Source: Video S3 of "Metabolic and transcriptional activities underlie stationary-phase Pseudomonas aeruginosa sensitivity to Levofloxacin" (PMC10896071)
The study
The authors treat non-growing, stationary-phase cultures of two P. aeruginosa reference strains (PAO1 and PA14) with Levofloxacin, a fluoroquinolone that inhibits DNA topoisomerases, and compare them with E. coli and with recA mutants using survival counts, time-lapse microscopy and metabolic assays.

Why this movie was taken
It is the first replicate for wild-type PA14 under the drug. Cells were grown 16 h with SytoxBlue (a dye for cells already membrane-compromised before seeding; not among the channels listed for the movie), then placed on a 1.5% agarose pad of their own cell-free spent medium with 5 µg/mL Levofloxacin (about 15 times the MIC) and propidium iodide. Single panel: phase contrast (grey) merged with propidium iodide (red; enters cells that have lost membrane integrity, scored as non-viable). Imaging began about 30 min after seeding, at 37°C; one frame every 10 min for 24 h, printed clock in h:min. Scale bar 10 µm.

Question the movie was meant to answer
What happens to the shape, integrity and propidium iodide staining of individual cells during treatment, and when?

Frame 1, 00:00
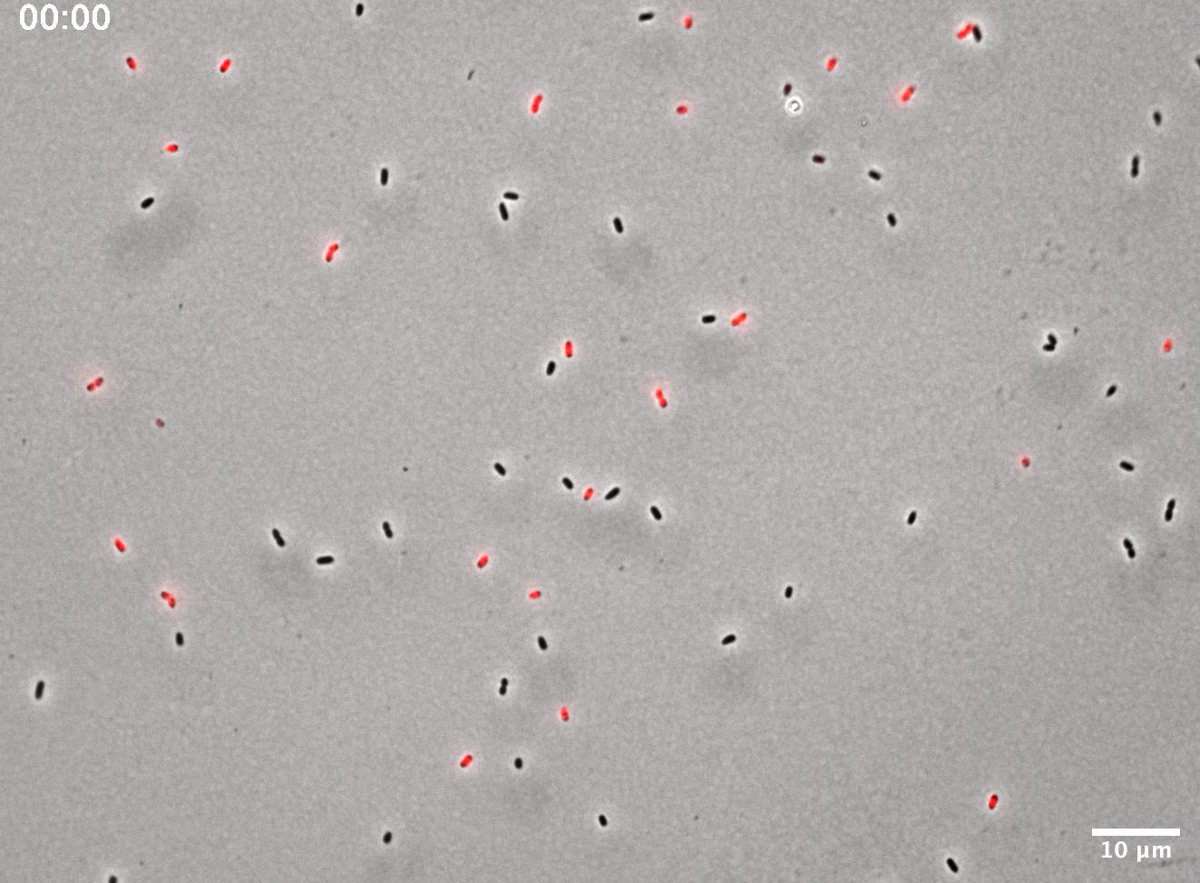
These are stationary-phase *Pseudomonas aeruginosa* PA14, bacteria that have exhausted their growth medium and sit on spent medium, where little growth is expected. Even without dividing, a cell needs an intact envelope to hold its ion gradients and contents, and topoisomerases to manage DNA supercoiling during residual transcription. Levofloxacin traps gyrase and topoisomerase IV on cut DNA, and the complexes can become double-strand breaks. In growing bacteria, RecA senses such damage and induces the SOS response, which drives repair and can block division, giving filaments. In *P. aeruginosa*, RecA activation can also switch on pyocin genes, including lysis enzymes. The movie asks whether non-growing cells keep their rod shape and envelope, and when either fails.

Now most cells are compact, phase-dark short rods, mostly 1.3–2 µm long, so they retain dense cytoplasm and exclude propidium iodide. A few are paired or constricted, probably divisions completed or stalled as nutrients ran out. No filaments are visible. About two in five (roughly 25 of 65) already carry propidium iodide, so their membranes are breached, yet most remain rod-shaped; two more small rods show only a trace. Some probably died during culture or handling; but with 30 minutes of drug exposure already elapsed and SytoxBlue not shown, early drug deaths cannot be excluded.

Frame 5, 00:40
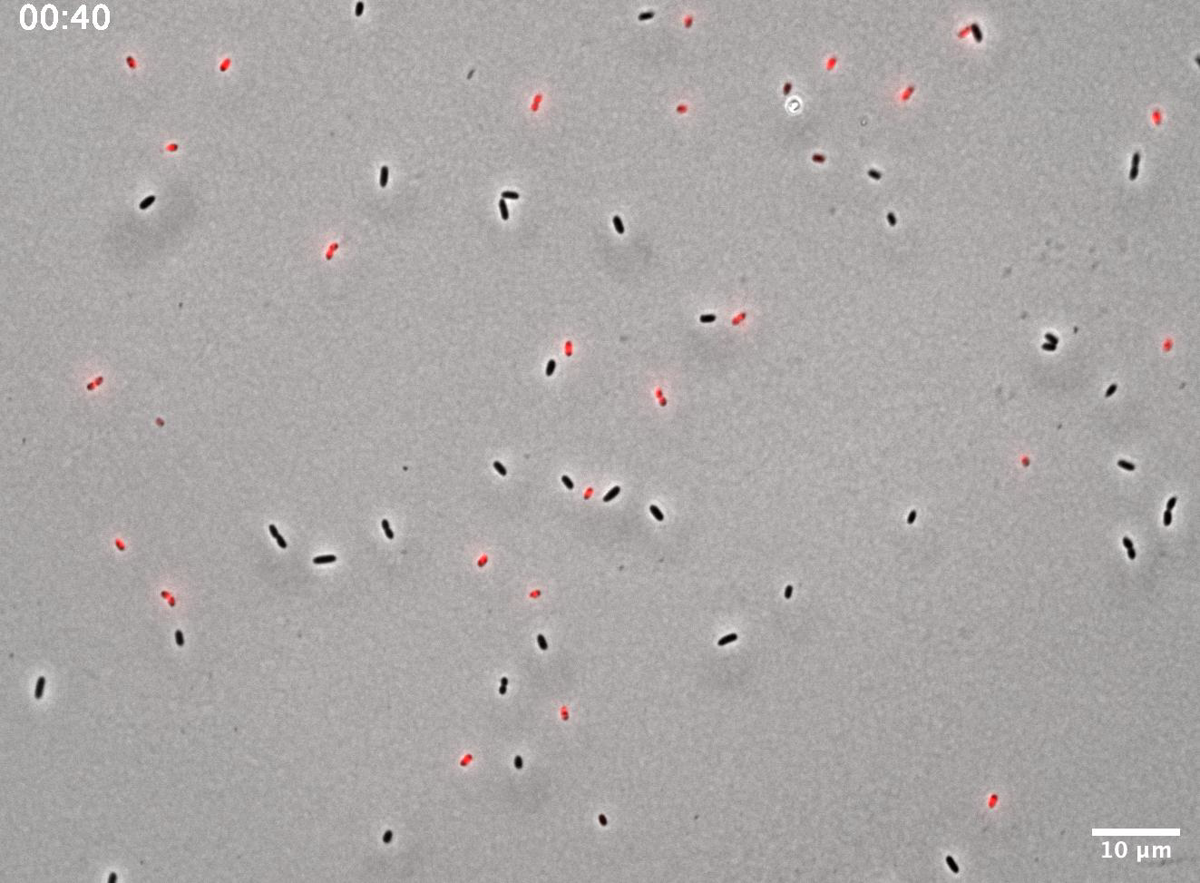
A subset of the intact cells is still building envelope despite the drug. Several rods lengthen by very roughly a third over 40 minutes while keeping about the same width and staying phase-dark, which fits side-wall synthesis better than simple swelling. In a few, the waist deepens at mid-cell, so septation is advancing too. "Non-growing" is therefore too strict for these cells, and some constrictions I called possibly stalled are still active. They probably draw on reserves, leftover nutrients or better oxygen supply on the pad. Levofloxacin may already be trapping topoisomerases on DNA, but this has not stopped elongation in these cells. Many other rods barely change.

One previously intact cell becomes propidium iodide-positive between 00:30 and 00:40, with no obvious elongation and its rod shape preserved. Its membrane was breached without visible explosive lysis; a drug effect or late stationary-phase death could explain it. Dimming of already stained cells may be photobleaching, so it is not evidence of membrane repair.

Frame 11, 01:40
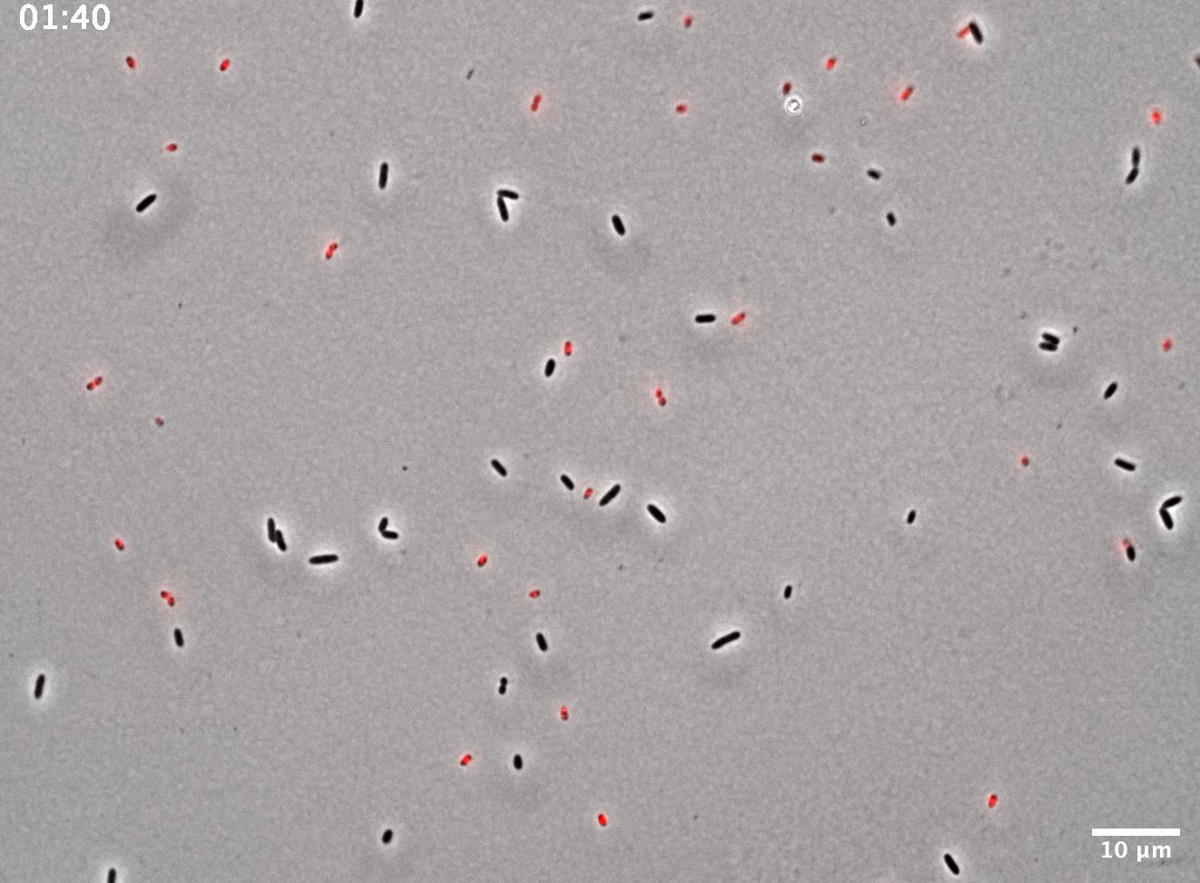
Several cells are completing divisions in the drug. At least three constricted rods resolve into two phase-dark daughters that swing into a V or slide alongside each other, mostly by 01:10, and another pair kinks at its junction by 01:40. Their chromosomes had probably already replicated and segregated, so closing the septum needed little further topoisomerase work. The daughters probably pivot because their new poles still adhere while they elongate. Other rods keep lengthening without filamenting, whereas many small cells and one deeply waisted pair barely change, so activity remains uneven.

Envelopes also keep failing, and in two ways. By 01:20 one short, non-elongating rod is clearly propidium iodide-positive and keeps its shape, a leak behind a standing wall. In a constricted pair that had lengthened little, one daughter instead bursts between 01:10 and 01:20: its dense body shrinks to a pale stub within one frame, and propidium iodide spreads beyond its former outline, probably on spilled DNA. Its sibling stays dark and unstained, so the septum had probably sealed the two cytoplasms apart. Drug damage or pyocin-linked lysis could explain the burst, but neither is shown.

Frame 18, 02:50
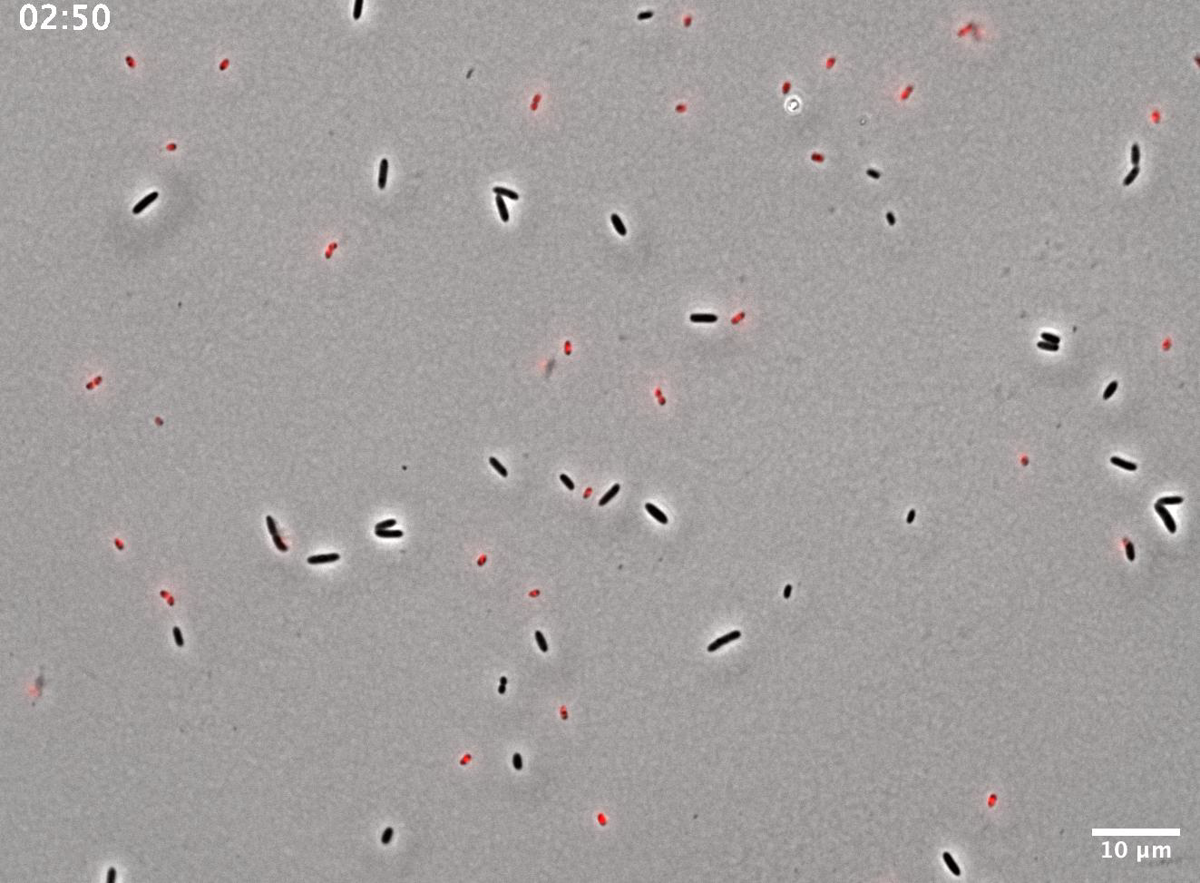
Lysis, seen in one daughter at 01:20, now spreads: at least four phase-dark cells lose their dense bodies within one or two frames. One goes between 01:50 and 02:00, two more between 02:00 and 02:20, including a rod touching an already stained cell, and one daughter of a sliding pair by 02:30. Each leaves a pale ghost with smeared propidium iodide spreading beyond the former outline, probably on spilled DNA. The early-stained cells, by contrast, stay compact, so their membranes leak while the wall still holds.

This abruptness suggests sudden wall failure under turgor. In *P. aeruginosa* biofilms, ciprofloxacin or DNA damage induces the pyocin endolysin Lys through RecA, and cells turn round within seconds and explode (PMC4834629). The delay here fits, and so brief a round stage would usually fall between 10-minute frames, but the movie does not show the cause.

The lysed daughter's sibling stays dark and unstained, so they no longer shared cytoplasm. Other survivors still lengthen, and one V-shaped pair folds almost parallel, while many small rods remain unchanged.

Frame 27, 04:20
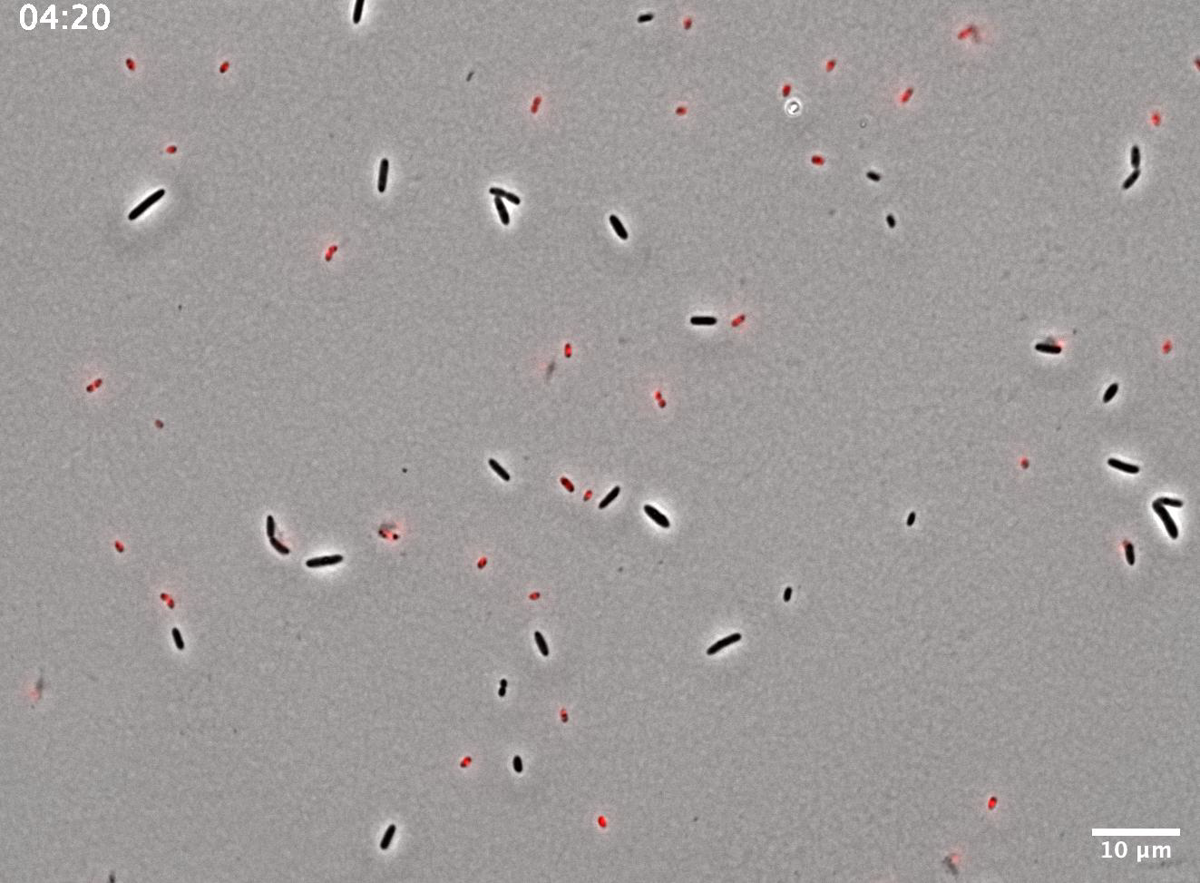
Lysis continues, mainly among cells that had been growing, whereas several tiny, non-elongating rods remain dark and unstained. The folded pair is intact at 03:00. By 03:10 one daughter has burst and its sibling, still rod-shaped, is strongly propidium iodide-positive; by 03:30 that sibling has also collapsed. Membrane breach can therefore precede wall failure, so the two death modes I separated can be successive stages. Shared damage, or lytic enzymes released by the neighbour, could explain the near-synchrony. Yet when one of a side-by-side pair lyses by 04:00, its sibling stays intact.

Another solitary rod becomes a ghost by 03:30. Near the centre of the field, a short rod instead stains gradually from about 03:10 and keeps its outline, suggesting a slow leak.

Survivors still build envelope, unevenly. The fastest rod lengthens by nearly half, from 3.6 to 5.2 µm, and another kinks sharply at mid-cell, probably dividing. Two mid-length rods, each a little over 3 µm, have stopped. Growth may make Levofloxacin damage more lethal, through replication or active wall remodelling, but this association does not prove it.

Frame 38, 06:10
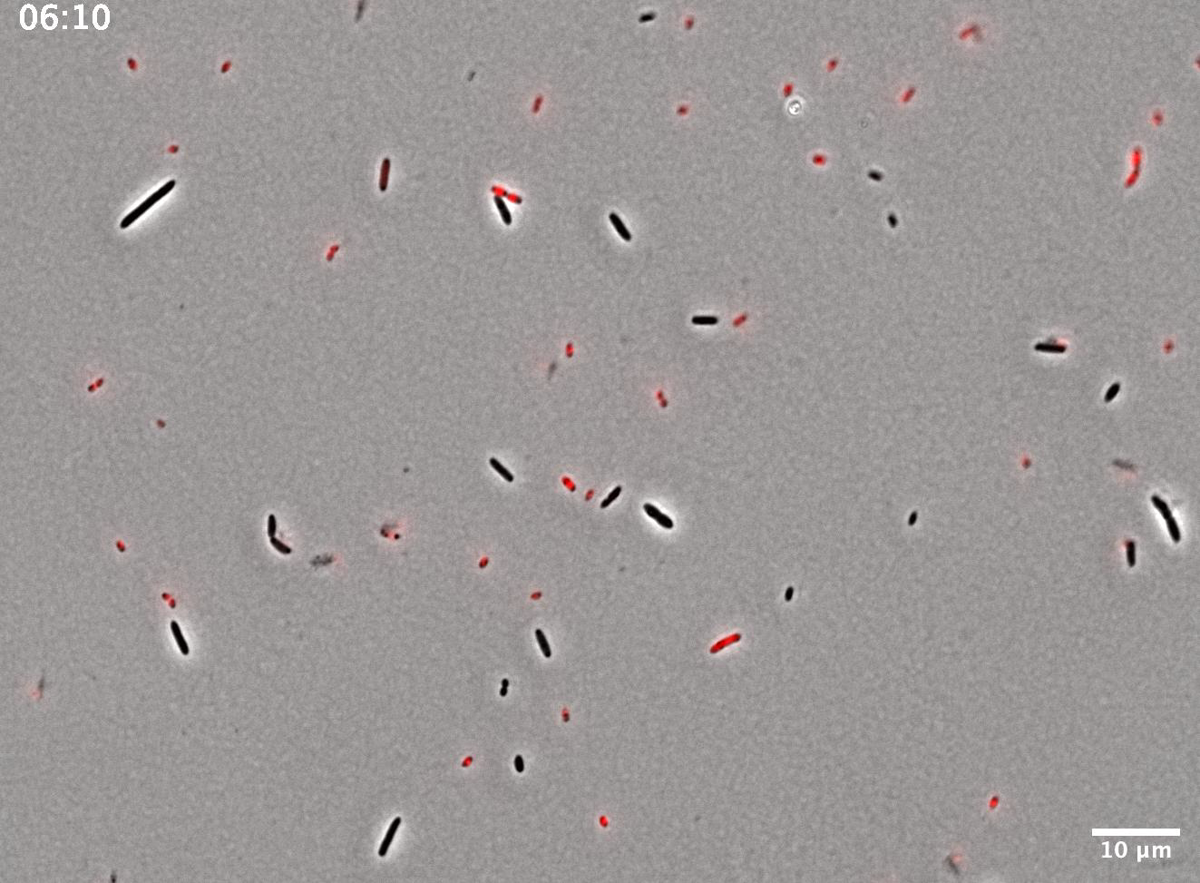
Growing cells are now dying by both routes, while a few survivors elongate without dividing. Three phase-dark rods burst into pale ghosts by 04:30, 04:50 and 05:30, and one arm of a V-shaped pair vanishes by 05:50, probably also lysed. Its sibling keeps lengthening and has an uneven waist.

Other cells leak without bursting. A long rod takes up propidium iodide by 04:40 and is still rod-shaped 90 minutes later, so membrane breach need not lead promptly to wall failure, as it did in the folded pair. In a kinked pair, one daughter stains by 04:50 and the other from about 05:10, consistent with separate cytoplasms failing after shared damage. In another V, one arm has itself constricted, and both its halves stain from 05:50 beside a dark sibling. A solitary rod stains faintly by 06:10. Two tiny rods that held only a trace of dye at the start are now about four times brighter, so static cells can leak for hours; other tiny rods stay unstained.

The longest survivor grows from 5.2 to 8.1 µm with no visible septum, now approaching a filament. SOS-linked division block probably explains this, though SOS is not shown. One central rod, stuck near 3.3 µm since about 01:40, develops a one-sided notch from about 05:00, perhaps cytoplasm pulling off the wall.

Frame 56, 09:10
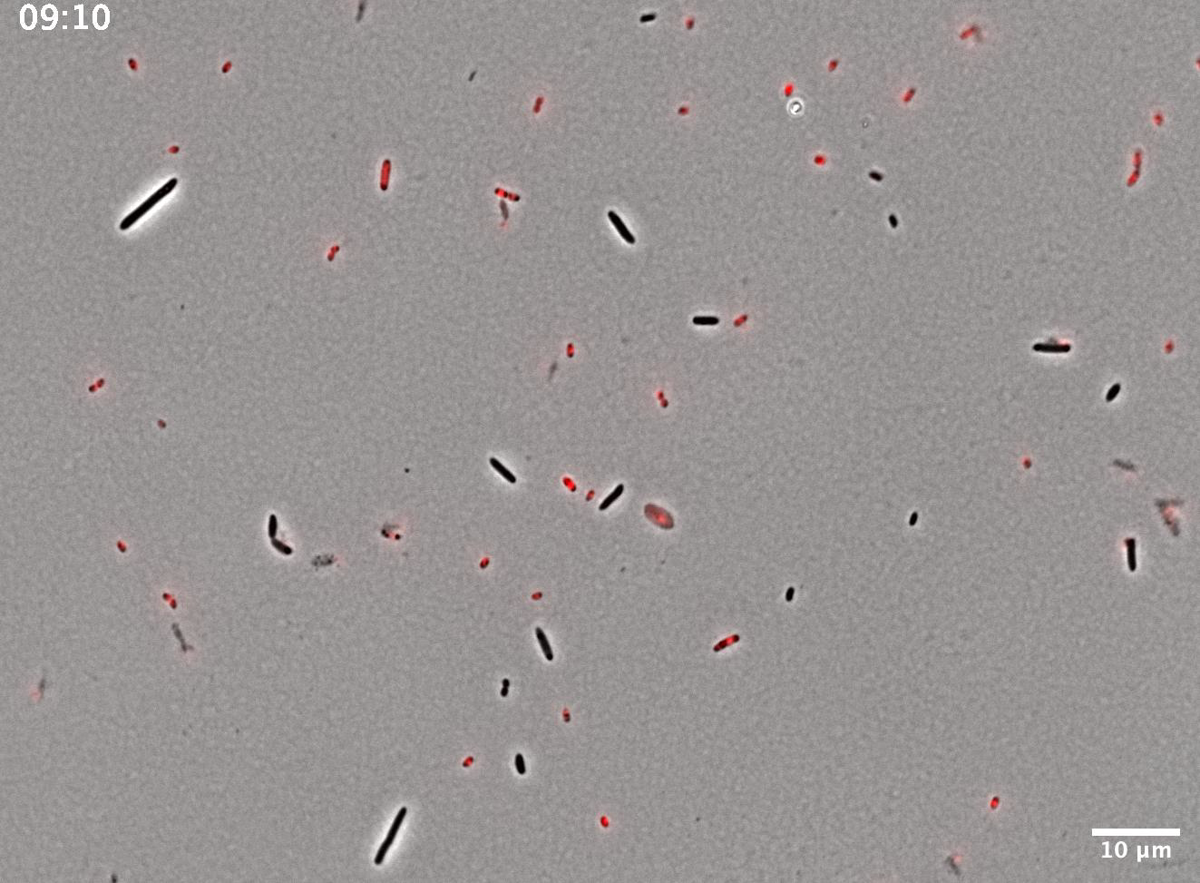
Growing cells keep dying, and the frames now catch the step between rod and ghost. The last arm of the V that lost its partner at 05:50 is a dense rod of about 6 µm at 08:10; by 08:20 it is a propidium iodide-positive sphere about 3 µm across, and by 08:40 it has collapsed. The wall therefore lost its hold on shape within one frame, while some envelope briefly held the contents. In explosive lysis elsewhere, round cells exclude such dyes until they burst (PMC4834629); here the membrane already leaks.

A broad rod near the centre deepens its mid-cell waist until a pale gap divides it, probably an advancing septum, with a small refractile spot in each half. Still dense at 09:00, it is a swollen, pale, stained oval at 09:10, so its failure is just as sudden.

Two others end as ghosts. One rod bursts by 06:30. The dark arm of the V with two stained halves takes up propidium iodide from 07:00 and collapses by 07:30. The long rod that leaked at 04:40 still keeps its outline, so collapse remains optional.

Survivors diverge. The central notched rod fills its indentation by about 08:10, never stains, and resumes growth, from 3.3 to 3.8 µm, so both arrest and indentation were reversible. Another rod grows from 4.9 to 7.2 µm without dividing, while the longest nearly stops at 8.5 µm.

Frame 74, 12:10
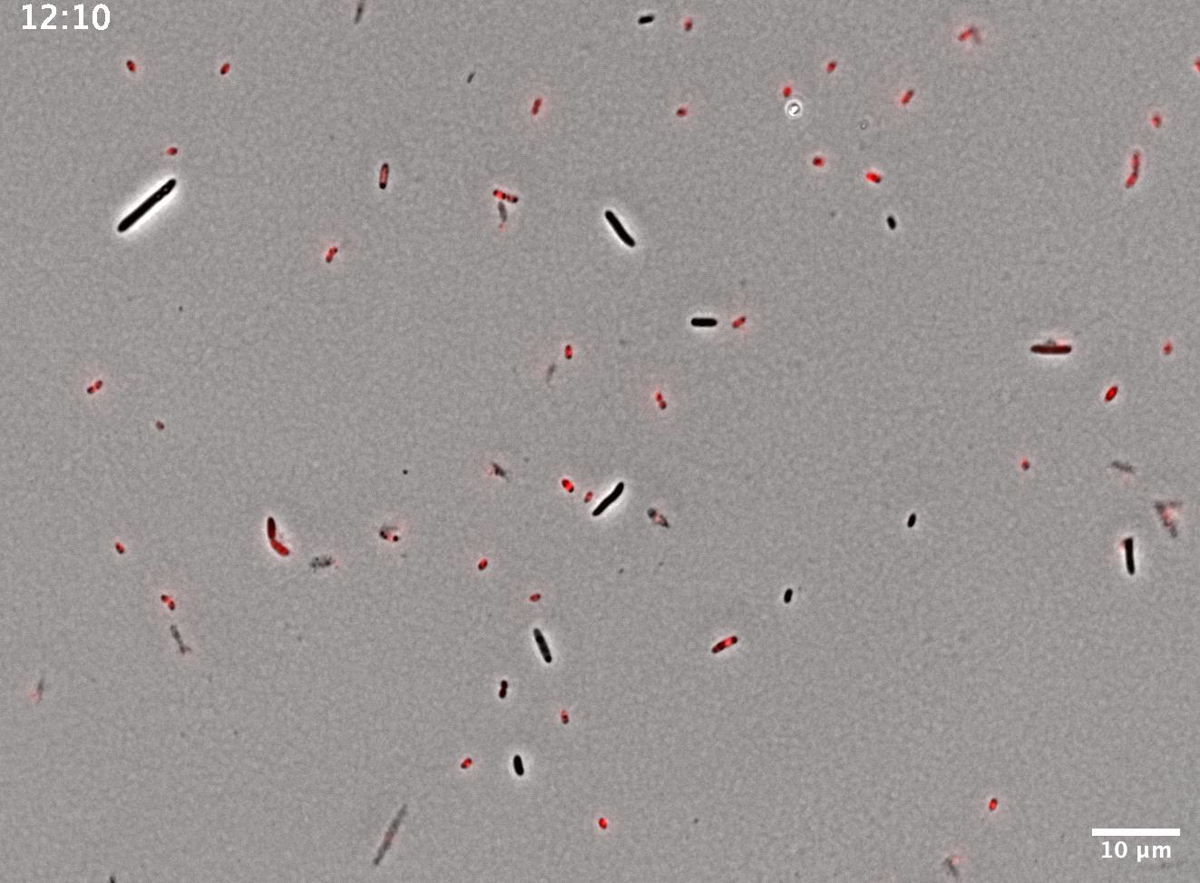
Death now reaches the longest growers and also some small, quiet cells. A rod that had lengthened steadily to about 8.5 µm, still dense at 11:10, is a pale ghost by 11:20, so elongation without division did not rescue it. A mid-length rod near the centre is a propidium iodide-positive sphere at 09:50 and a frayed ghost by 10:00, a second case of rod shape being lost just before collapse. The swollen oval lasts almost an hour before shrinking to a small remnant by 10:10, so its weakened envelope was only an intermediate stage.

Elsewhere membranes fail first. Both arms of a V-shaped pair, and the rod beside an old ghost, take up propidium iodide by 12:10 while keeping their outlines. Two small, compact cells stain by about 09:30 and 11:30 without bursting: one had barely grown, the other had lengthened from 1.5 to 2.6 µm in the first hours and then stopped. Low or arrested activity therefore delays death at best. Such cells may retain too little turgor or wall-degrading activity to lyse. One long-stained rod abruptly shrinks and dims by 12:10, probably losing DNA and remaining turgor.

Survivors still grow. The once-notched central rod lengthens by about a third, to 5.1 µm, and bends, and the daughter whose sibling burst at 01:20 reaches about 4.2 µm. The longest cell adds little, at 8.7 µm, and shows two small round refractile spots toward one end, more like inclusions or vacuoles than envelope damage. Several tiny rods remain unstained.

